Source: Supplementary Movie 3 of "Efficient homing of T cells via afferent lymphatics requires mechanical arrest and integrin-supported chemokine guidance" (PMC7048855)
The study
The authors inject immune cells into the afferent lymph vessel that drains to the popliteal lymph node of mice, and use imaging to study how activated CD4 T cells arriving in lymph behave in the node. Such cells first reach the subcapsular sinus, a space beneath the collagen-rich capsule; the tissue on its inner side is the parenchyma, with the T cell zone deeper in.

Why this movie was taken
It tests the part played by chemokine receptors. Mouse wild-type CD4 T cells were activated in vitro and treated before injection with pertussis toxin (PTX), which inactivates Gαi proteins and so blocks signalling by all chemokine receptors and some other receptors. The node was removed and filmed ex vivo by two-photon microscopy. Green: the PTX-treated T cells. Blue: second harmonic generation (SHG), a label-free signal from collagen that shows the capsule. Single panel; no untreated cells are labelled. The printed clock runs from 0:00:00 to 0:39:46, read as h:min:s. Scale bar 20 µm.

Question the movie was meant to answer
How do activated T cells move, and where in the lymph node do they go, when Gαi signalling is blocked?

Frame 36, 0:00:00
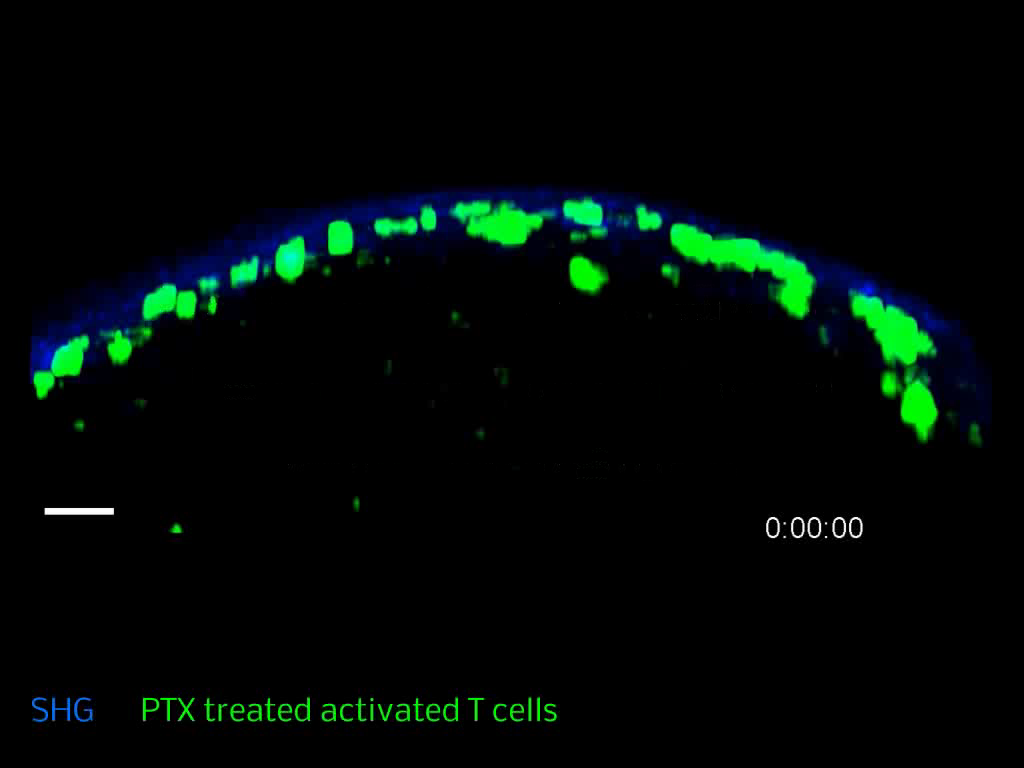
The T cells lie at the node's entry compartment: lymph has carried them into what is probably the subcapsular sinus, and the frame shows most of them strung in a thin band directly against the inner face of the SHG-bright collagen capsule. Some are separate, compact bodies roughly 10 µm across, while others form continuous clumps where single cells cannot be resolved. A few bodies sit slightly deeper, within about 20 µm of the capsule, and the parenchyma beyond holds only faint specks too small to be whole cells, perhaps fragments or cell edges clipped by the optical section.

The sinus is bounded by lymphatic endothelium, with a ceiling under the capsule and a floor over the parenchyma. Neither is labelled, so whether the deeper bodies have crossed the floor is uncertain. In other work, CCR7 and its ligands CCL19 and CCL21 guide dendritic cells through this floor and T cells towards the T cell zone. PTX ADP-ribosylates Gαi, uncoupling it from these receptors while leaving adhesion molecules and the actomyosin machinery in place. The experiment therefore asks whether the cells can still crawl, and whether they can leave the sinus, without that guidance. One frame shows location, not motility, and peripheral cells could simply be recent arrivals.

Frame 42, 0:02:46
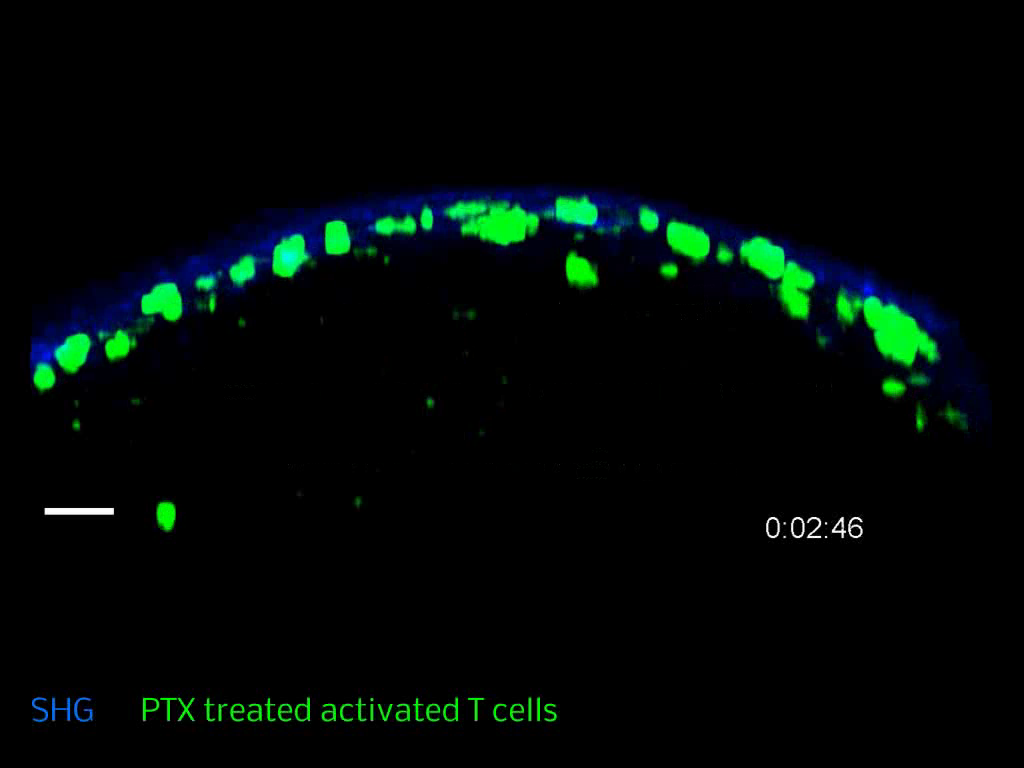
The PTX-treated T cells can still shift and change shape, but most hold their places under the capsule, so blocking Gαi has not frozen them. Along one flank, a continuous clump loosens within the first minute into separate bodies displaced by only a few micrometres, which suggests packed, weakly motile cells rather than one fused mass. Many neighbours barely move. A large body at the inner edge of the band thins steadily to a sliver without travelling inward; it is probably leaving the optical section, so this is not evidence of entry into the parenchyma.

One speck I described as too small to be a cell was the clipped edge of one: a whole T cell now emerges from the deep limit of the imaged tissue, about 60 µm below the capsule. Its leading edge advances some 6 µm toward the capsule, beyond the slight tissue drift, consistent with slow crawling by actomyosin without Gαi input. Its route there was not filmed, so it does not show that a blocked cell crossed the sinus floor.

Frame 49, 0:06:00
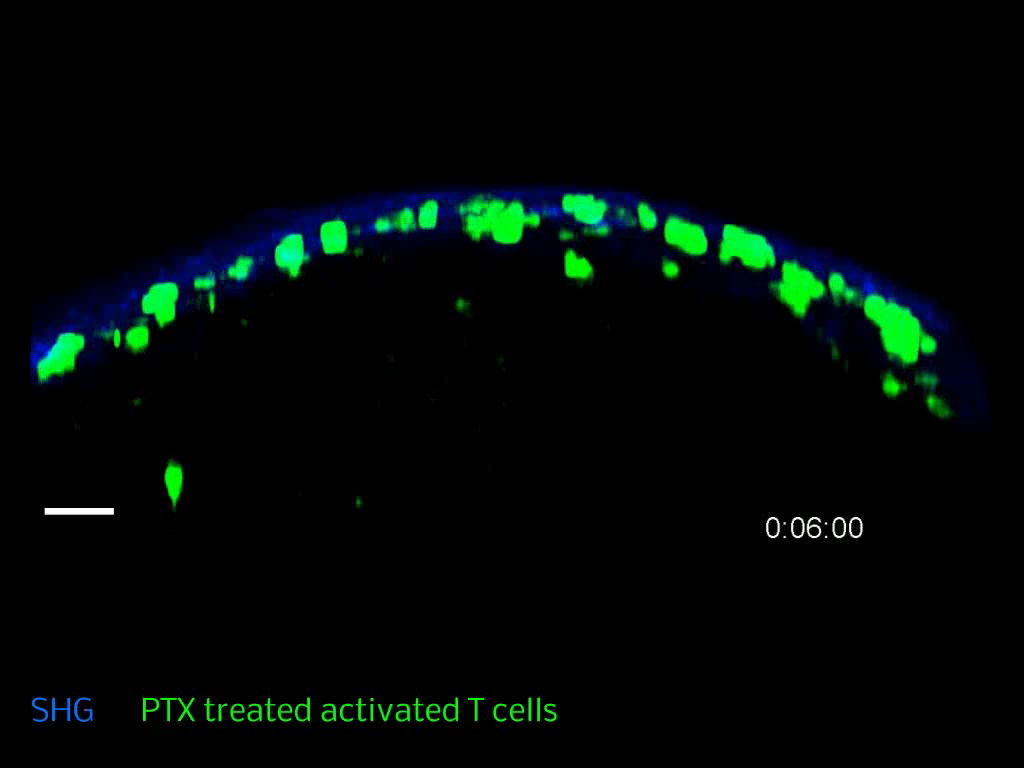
The deep T cell shows that activated cells can still crawl vigorously without Gαi signalling. It changes shape in place until about 0:03:42, then pushes a narrow front toward the capsule, stretches to about 15 µm, and pulls its rear forward between 0:05:05 and 0:05:33, ending broad in front with a tapered tail. Its front gains about 12 µm, mostly at around 6 µm/min, so "slow crawling" in my last note fits only its pauses. This cycle suggests actin-driven protrusion followed by myosin-driven rear contraction, although clipping at the imaging limit may have hidden part of the rear early on. The cell heads away from the deeper tissue; one track cannot show whether that direction is random.

Under the capsule, cells rearrange locally: two on one flank come into contact, a neighbour shifts about 6 µm sideways along the band, and a linked chain on the other flank separates. None visibly moves from the band into the parenchyma, so these cells retain motility but are not seen leaving the sinus region.

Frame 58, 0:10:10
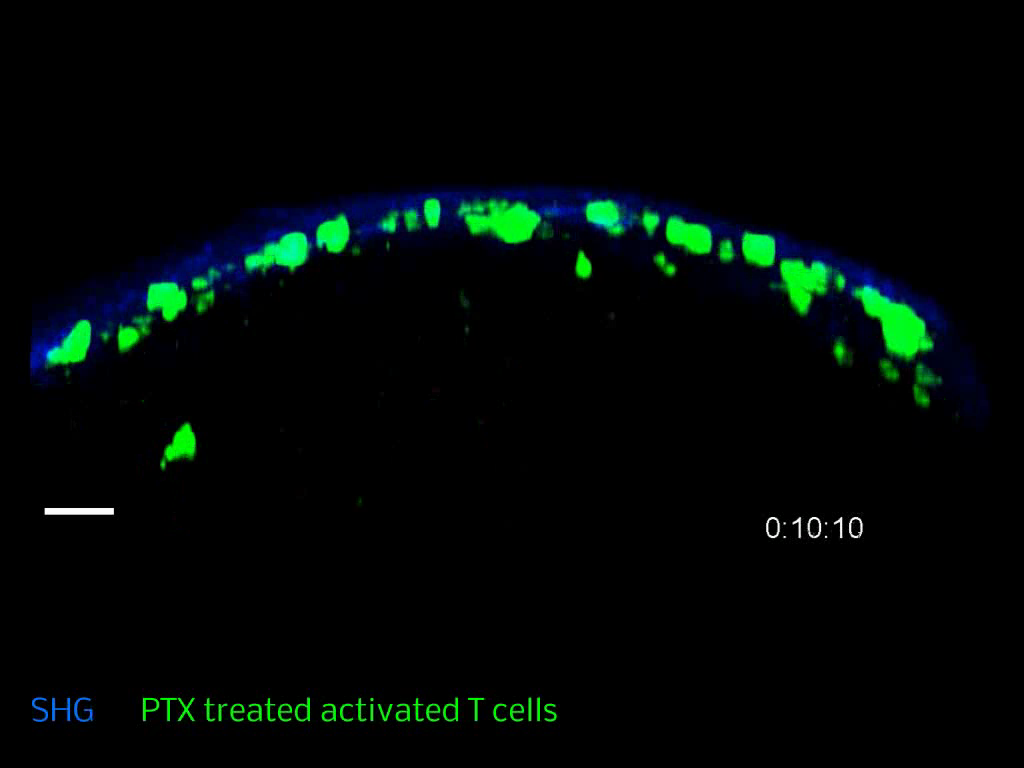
The deep T cell turns as it crawls, so losing Gαi input has not stopped it from forming a new front. It advances about 5 µm toward the capsule by 0:06:56, then stalls, shifting slightly sideways and rounding up with a two-lobed front at 0:08:47. Within the next minute it stretches again and heads obliquely toward the capsule at about 8 µm/min, trailing a thin tail. The two lobes may be competing protrusions, one of which won and set the new direction. Stop, repolarise and turn fits self-organised actin polarity without chemokine steering, although one cell cannot establish random migration. It remains roughly 40 µm below the capsule.

The cells in the band stay confined but active: one slides about 5 µm along the capsule, another reaches its neighbour, and the outermost reshapes in place. A faint body about 20 µm deep on one flank grows clearer, but no cell is seen moving there from the band, so it probably entered the optical section rather than crossing the sinus floor.

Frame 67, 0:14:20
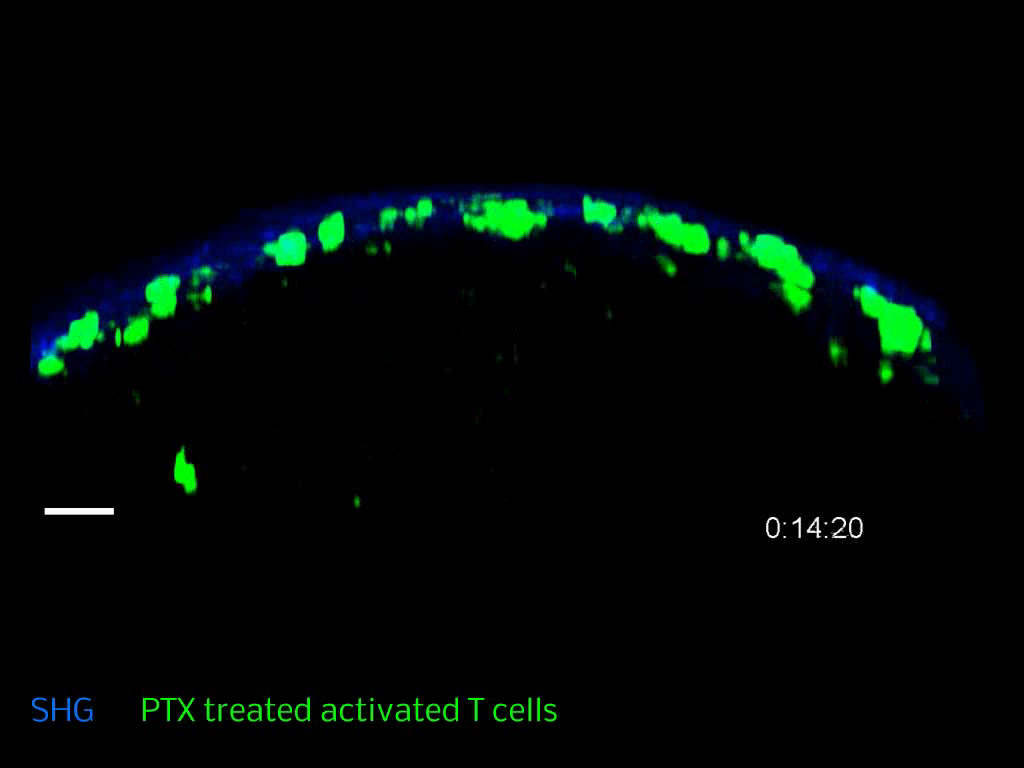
The deep T cell reverses course, so crawling without Gαi input is not committed to the capsule. It carries its broad front a little further to 0:10:38, then by 0:11:33 draws in its tail and rounds up. By 0:12:29 it is a slim, capsule-to-centre ellipse, and its body then moves about 7 µm deeper by 0:14:20, fastest at first. The old front has probably collapsed and actin rebuilt protrusion at the opposite pole. The earlier capsule-ward run therefore looks less like a fixed bias, and the inward run shows that this cell can move deeper, but it is only one cell and it was already past the sinus region.

The band still reshuffles along the capsule. The outermost body resolves into two, and on the other flank a cell lengthens and joins the neighbouring clump by 0:13:24. A small body beneath the middle of the band dwindles without a visible inward path, so it probably left the optical section. No band cell visibly enters the parenchyma.

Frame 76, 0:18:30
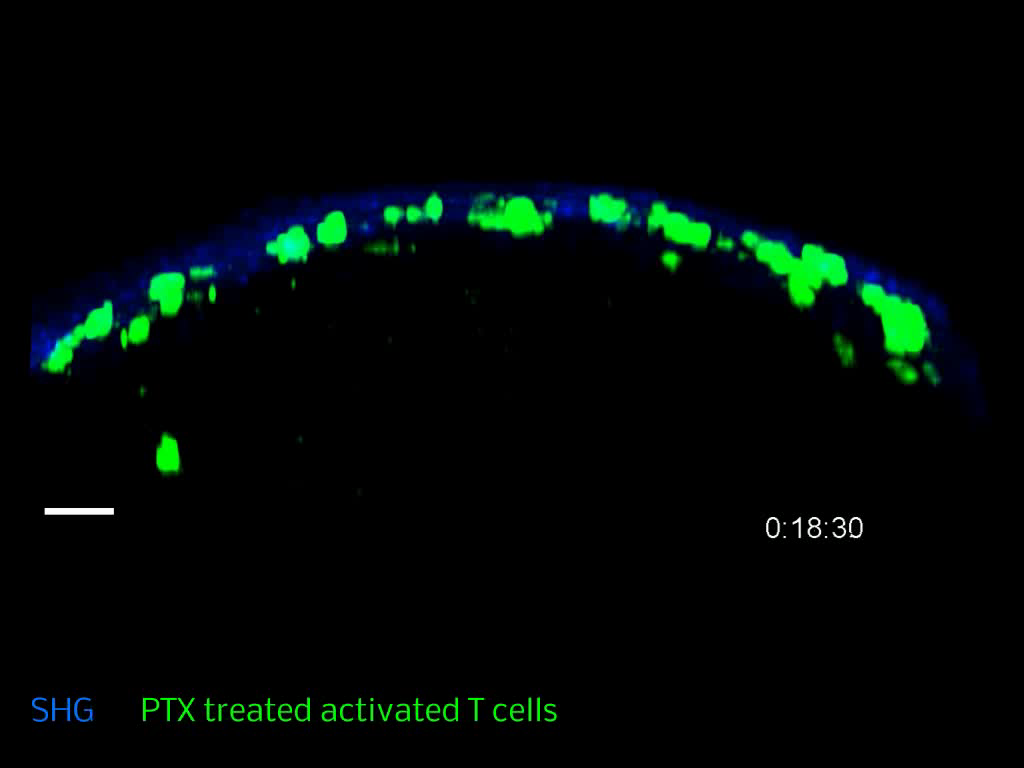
The deep T cell keeps crawling without Gαi input but gains little ground, because its front keeps collapsing and reforming. Its inward run ends by about 0:15:15; within the next half minute its body lurches about 4 µm back toward the capsule behind a broad, lobed front. It then slims, stretches to about 13 µm along the capsule-to-centre axis by 0:17:06, and rounds up and shifts sideways by 0:18:02. Net displacement is only about 7 µm, obliquely toward the capsule, which strengthens the case for intact actomyosin without stable directional bias. Some apparent slimming may be the cell rotating or leaving the section.

Under the capsule, one flank's clump spreads roughly 9 µm along the collagen, and a distinct body resolves at its outer edge. On the opposite flank, the two outermost bodies become linked by a narrow bridge, probably a contact or an extended cell. The faint bodies about 20 µm deep reshape locally, but no cell is seen passing from the band into the parenchyma.

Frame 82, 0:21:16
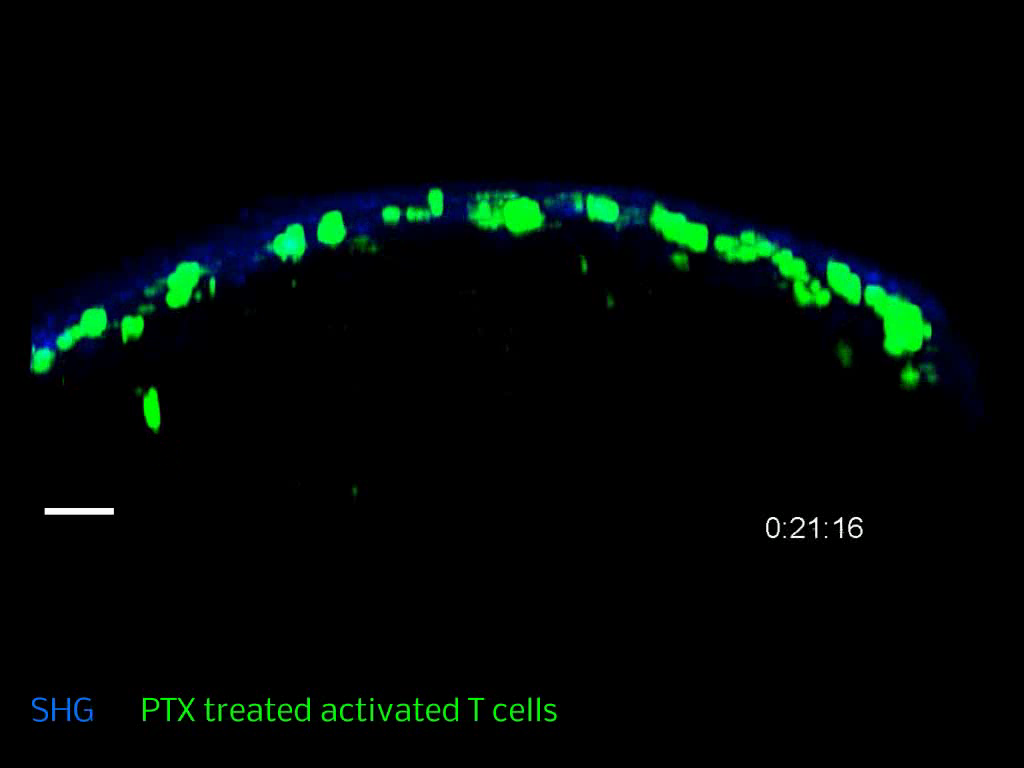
The deep T cell has recovered a persistent front, so without Gαi signalling it can still make a directed run. It stretches along its path and moves about 14 µm toward the capsule, fastest at roughly 7 to 8 µm/min from 0:18:57 to 0:19:53, then at about 4 µm/min. A thin tail trails from 0:19:53 to 0:20:48 and is gone by 0:21:16, consistent with myosin-driven rear retraction or the tail leaving the section. It remains about 25 to 30 µm below the capsule. After two sustained runs this way, my claim of no stable directional bias was too firm: chance persistence or guidance along unlabelled stroma are both possible.

The band loosens along the capsule. The outermost flank clump spreads outward and separates, and on the opposite flank a cell moves about 7 µm sideways out of a cluster. A small body brightens briefly beneath the band near 0:20:21, probably a cell clipped by the section; no band cell is seen entering the parenchyma.

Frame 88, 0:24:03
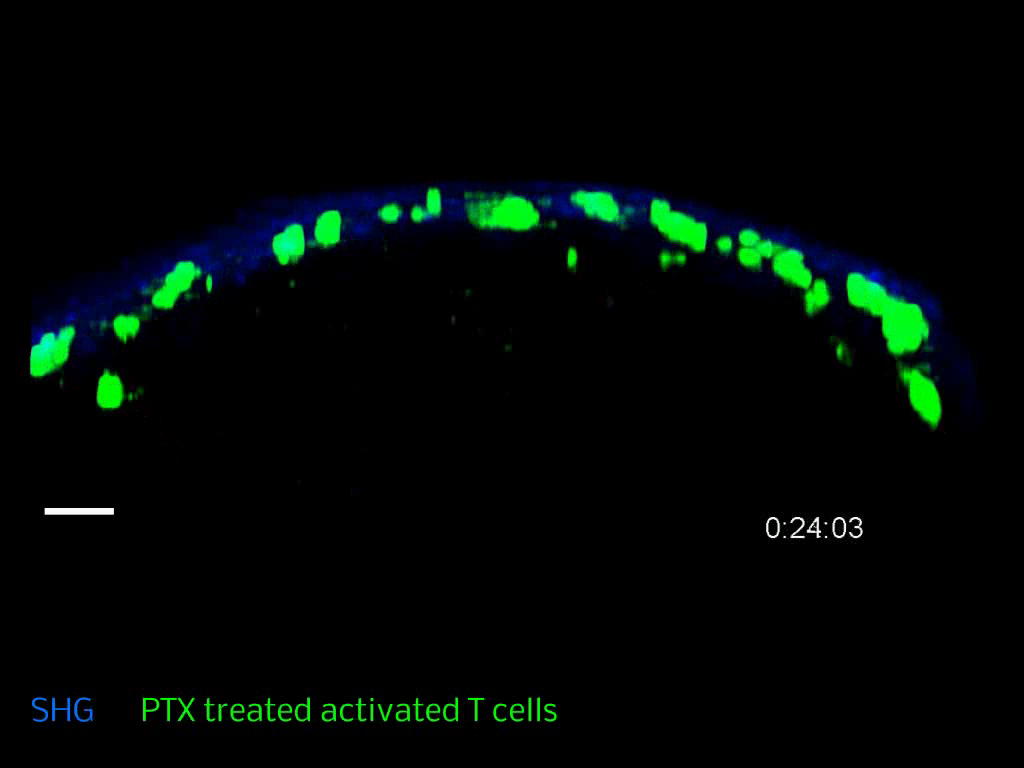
Crawling without Gαi input now looks similar in the sinus region and deeper. One T cell in the band slides about 14 µm outward along the capsule into the outermost group, mostly between 0:21:16 and 0:23:07, while its inner neighbour barely moves, so tissue drift is not the cause. My earlier picture of weakly motile, locally reshuffling band cells was too restrictive for this one.

The deep cell widens and forks toward the capsule at 0:22:12 to 0:22:39, then keeps a single prong at 0:23:07, as if rival actin protrusions competed. It next rounds up and veers sideways, reaching roughly 8 µm/min at the end, with specks behind it that may be retracting tail remnants. Its edge now lies only about 9 µm from the nearest band cell.

On the opposite flank, a cell enters from the edge of the imaged tissue by 0:22:12, elongates and moves about 7 µm toward the clump there. No band cell is seen entering the parenchyma, so motility alone has not yet produced an observed exit.

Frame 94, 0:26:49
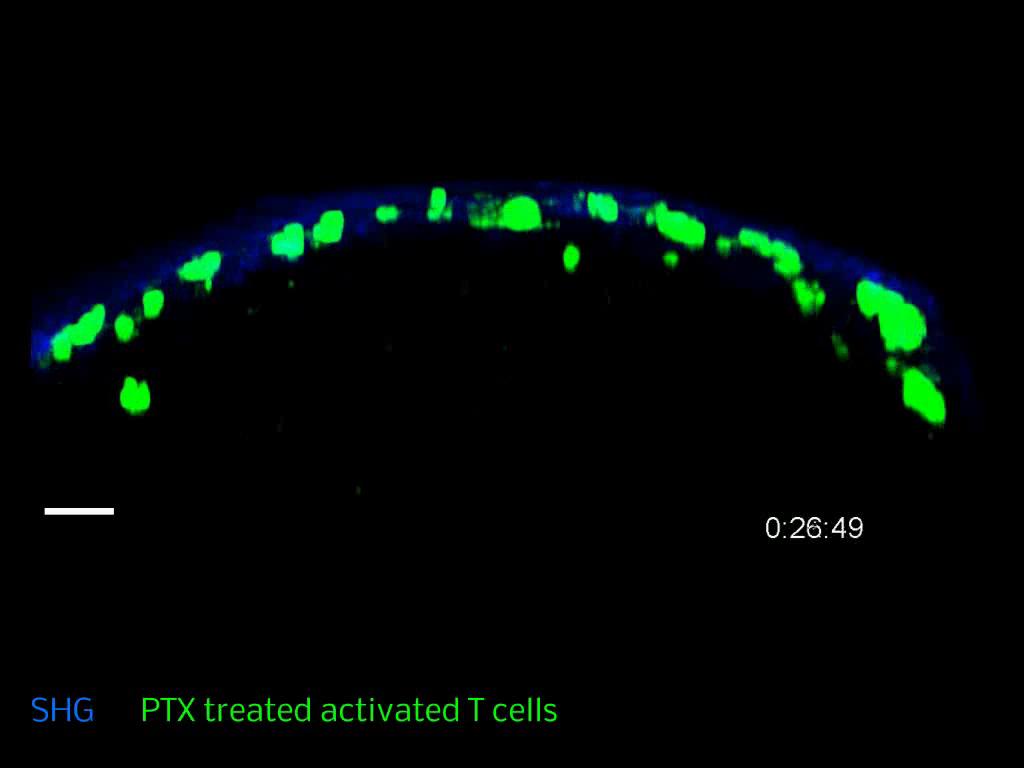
The deep T cell abandons its approach to the capsule and turns sideways, again without Gαi input. At 0:24:30 it has a pointed protrusion aimed at the band, but this is gone by 0:24:58. Its body then crawls about 10 µm the other way at a fairly steady 4 to 5 µm/min, ending slightly farther from the capsule with two lobes. This probably reflects collapse of one actin front and competition between new ones, and it weakens the idea of sustained guidance toward the capsule.

Above it, the band stays mobile but confined. Two joined T cells pull apart by 0:25:54, one moving about 4 µm along the collagen, which fits loose contact rather than firm adhesion. The outermost group elongates from 0:25:26, its leading end advancing roughly 11 µm along the capsule to its neighbour, so travel in the band is not only outward. A small body under mid-band enlarges in place, probably entering the section; no band cell is seen entering the parenchyma.

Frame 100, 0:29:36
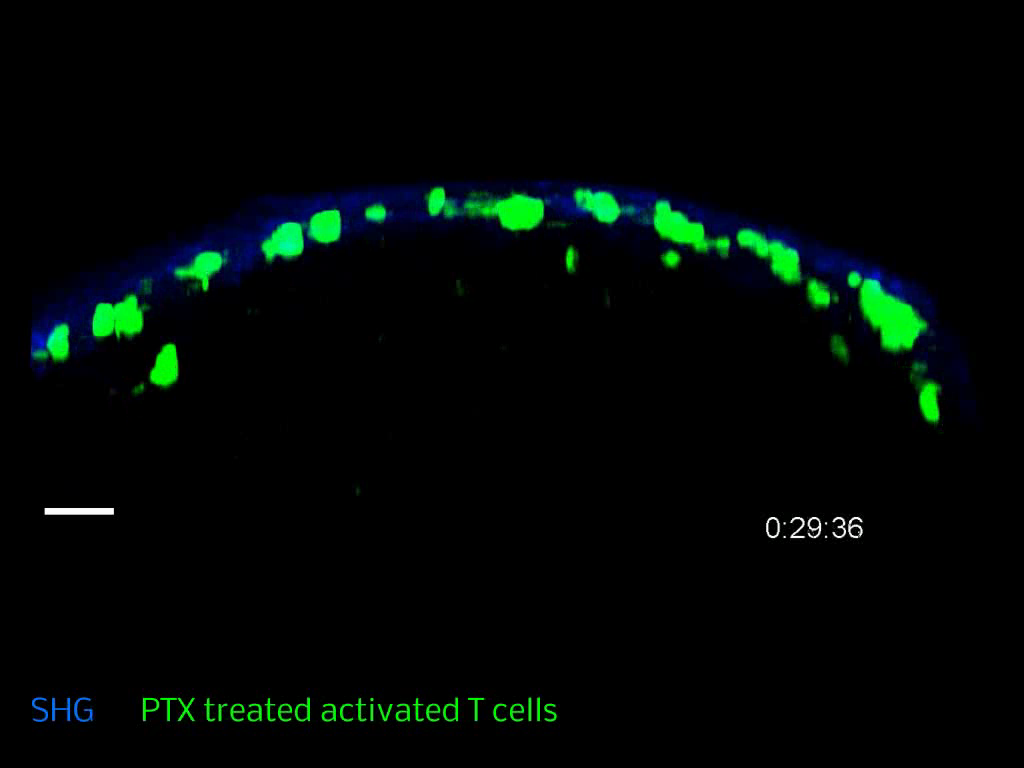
The deep T cell builds another lasting front without Gαi input, but the run now follows the capsule more than it approaches it. It barely gains ground until 0:27:17, when the two lobes give way to one slender body. It then crawls about 12 µm obliquely toward the capsule and the middle of the band, mostly at 5 to 6 µm/min. A rear knob almost separates at 0:28:12, rejoins by 0:28:40, and by 0:29:36 only a faint remnant trails behind. This fits a uropod being retracted by myosin, or membrane left behind. One new front has apparently outcompeted the other.

Above it, sinus-region cells travel toward each other. One leaves its outer neighbour by 0:27:45 and slides about 4 µm inward, while another crosses about 8 µm outward, so they end abutting. The next cell along extends a process along the collagen and keeps a thin spike pointing inward, but its body does not follow. No band cell is seen entering the parenchyma.

